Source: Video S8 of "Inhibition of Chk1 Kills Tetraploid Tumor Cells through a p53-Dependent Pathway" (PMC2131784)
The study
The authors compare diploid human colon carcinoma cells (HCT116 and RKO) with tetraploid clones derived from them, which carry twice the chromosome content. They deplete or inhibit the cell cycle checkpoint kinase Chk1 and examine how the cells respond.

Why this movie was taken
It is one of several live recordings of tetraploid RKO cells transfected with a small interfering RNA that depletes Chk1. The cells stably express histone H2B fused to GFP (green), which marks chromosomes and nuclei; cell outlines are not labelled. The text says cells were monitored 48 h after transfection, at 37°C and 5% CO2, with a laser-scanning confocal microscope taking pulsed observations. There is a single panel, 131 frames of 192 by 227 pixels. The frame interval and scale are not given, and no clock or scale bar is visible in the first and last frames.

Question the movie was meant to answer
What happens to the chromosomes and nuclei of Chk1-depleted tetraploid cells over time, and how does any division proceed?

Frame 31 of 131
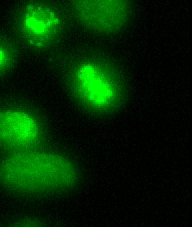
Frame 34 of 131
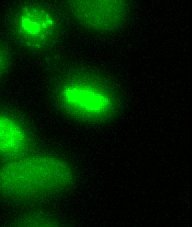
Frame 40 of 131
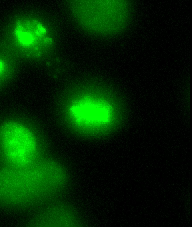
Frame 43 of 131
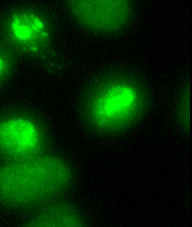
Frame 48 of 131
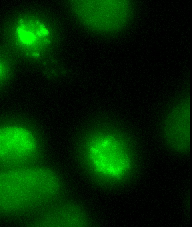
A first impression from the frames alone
Chromosomes seem to leave a plate that had already formed well. Seen: an outlying group at frame 23 is gone by frame 27, and frames 34-38 show a compact bar with nothing resolved beside it. A small separate clump then appears at frame 56, lies off the end of the bar at frame 58, shows as dim chromatin beside the plate at frame 60 and is clearly detached at frame 64. Established: if sister cohesion slowly fails in a long metaphase (cohesion fatigue), or if kinetochore attachments are lost, chromosomes scatter after alignment. Inference: the defect may be in keeping the plate, not in building it, which would point to a consequence of the long arrest more than to faulty congression. A tetraploid plate carries more chromosomes that could be lost in this way. An outlier hidden above or below the focal plane before frame 56 is the main alternative.

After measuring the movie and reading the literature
Stray chromosomes appear beside a once-tidy plate
In 1 of 6 filmed divisions of Chk1-depleted tetraploid cells, chromosomes lined up, looked tidy or nearly so for about two hours, and then a small clump was seen off the plate before the cell tried to divide; single-plane imaging cannot rule out that the clump was hidden earlier.

What cannot be tested comes first: there is no z-stack, centromere or tubulin marker, and no control-siRNA movie with an equally long metaphase. Cause and mechanism are therefore open, and the claim concerns one cell: 1 of 6 Chk1-depleted divisions examined.

In that cell the nucleus breaks down around frames 21-22, an outlying group is present at 23, and a compact bar stands from 26. Frames 34-40 are quiet: spot peaks are 4.0-5.2, against 18-43 for the clump at 58, 60 and 64. The plate then tilts and turns face-on. Projections leave it at 50-51, and from 55 a small clump recurs, though not in every frame, until it is detached at 63-64. It carries about 2.5-3% of the cell's H2B signal, perhaps two or three replicated chromosomes (inference).

Was it hidden earlier? The real clump, pasted beside early plates, is always found in focus or mildly blurred, but mostly missed when strongly blurred. An edge-on bar puts the poles near focus, favouring true absence. Against this, weak spots exceed threshold at 32, 33 and 43, and the escape falls in the tumbling period. Late loss is only slightly favoured, about 50%, over chromosomes never stably aligned, about 45%.

Fig 2B row V is this cell and gives about 5 minutes per frame, apart from a small mismatch at its 0' panel. Departure is about two hours after alignment; separation at about 195 minutes.

No other opened movie repeats the sequence. S5 already has weak spots at its first frames; these grow into groups on both sides, with fluctuating peaks of 18.8-46.5 at 28-36. S4 has outliers from frame 24 that come and go, and regains a compact bar before division. S6's outliers remain from congression and brighten again at 33. The two S3 plates stay clean after alignment apart from one plate-corner hit, but those divisions are short, so they do not test a long delay. S1 could not be scored.

Scattering after long metaphase is established (PMC3149067), and loss of an aligned plate is described for HIV-1 Vif (PMC11906157). The paper shows the extra piece in one panel but, in the passages read, does not discuss loss after alignment. What remains is one plausible instance of a known behaviour.

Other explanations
WHEN it arose. Never stably aligned, hidden out of focus or over the saturated bar until tumbling exposed it: about 45%. For: flickering weak spots at 32, 33, 43; S4 outliers flicker in and out from 24 onward; blur sigma 4-6 px hides a clump. Against: 34-40 quiet with the spindle axis nearly in plane. Debris or image artefact: about 5%. Against: the clump travels with the cell over 55-65 and neighbours stay put.
WHY (separate question; none tested). Unstable attachment with loss and re-capture: about 40%. For: in S4 outliers come and go and a compact bar returns at 62 before division at 64, though a weak peak (12.4) remains at 62 and a 40.0 peak at 61 was not traced by eye. Cohesion loss (fatigue): about 20%. For: about 2 h delay, and two-sided groups in S5. Against: S5 spots were present at its first frames, and S4 regains a bar. Damaged or under-replicated chromatin from premature mitosis: about 15%. For: the paper measures premature mitosis by flow cytometry. Pre-apoptotic change: under 10%. Against: two masses separate first at 65. Rest: unknown.

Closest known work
Nearest: PMC3149067 (opened at keyword passages). Five ways of prolonging bioriented metaphase lead to chromosome scattering with partial cohesion loss. Same: alignment, delay, scattering, then death or exit. Differs: not Chk1 or tetraploid, and cohesion was tested there.
PMC11906157 (opened at keyword passages): HIV-1 Vif pseudo-metaphase; plates form, then lose alignment, with polar chromosomes, and death or slippage. Same sequence, other cause.
What is left as new: only one possible instance in a Chk1-depleted tetraploid RKO cell, with no mechanism.
Abstract openings only: PMC5732777 (PARP inhibition, cohesion loss), PMC7574881 (CHK1 in mouse embryos). Daum et al. 2011 seen only as a citation.

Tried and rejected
Splice: frame differences rise at 61-65 because the cell swings; neighbours stay put. Bleaching: whole-cell signal mostly 325-370 thousand except when defocused or mistracked. The spot filter picks plate corners within about 5 px (S3 frame 33, 13.5 at 4.2 px), and several S4 and S5 hits lie that close, so close hits were not trusted without a look. My earlier draft said outliers worsen late in S4; the numbers do not show that (45.4 already at frame 24), and it is withdrawn. So is the statement that Chk1-depleted plates are often poorly held. No physical scale derived.

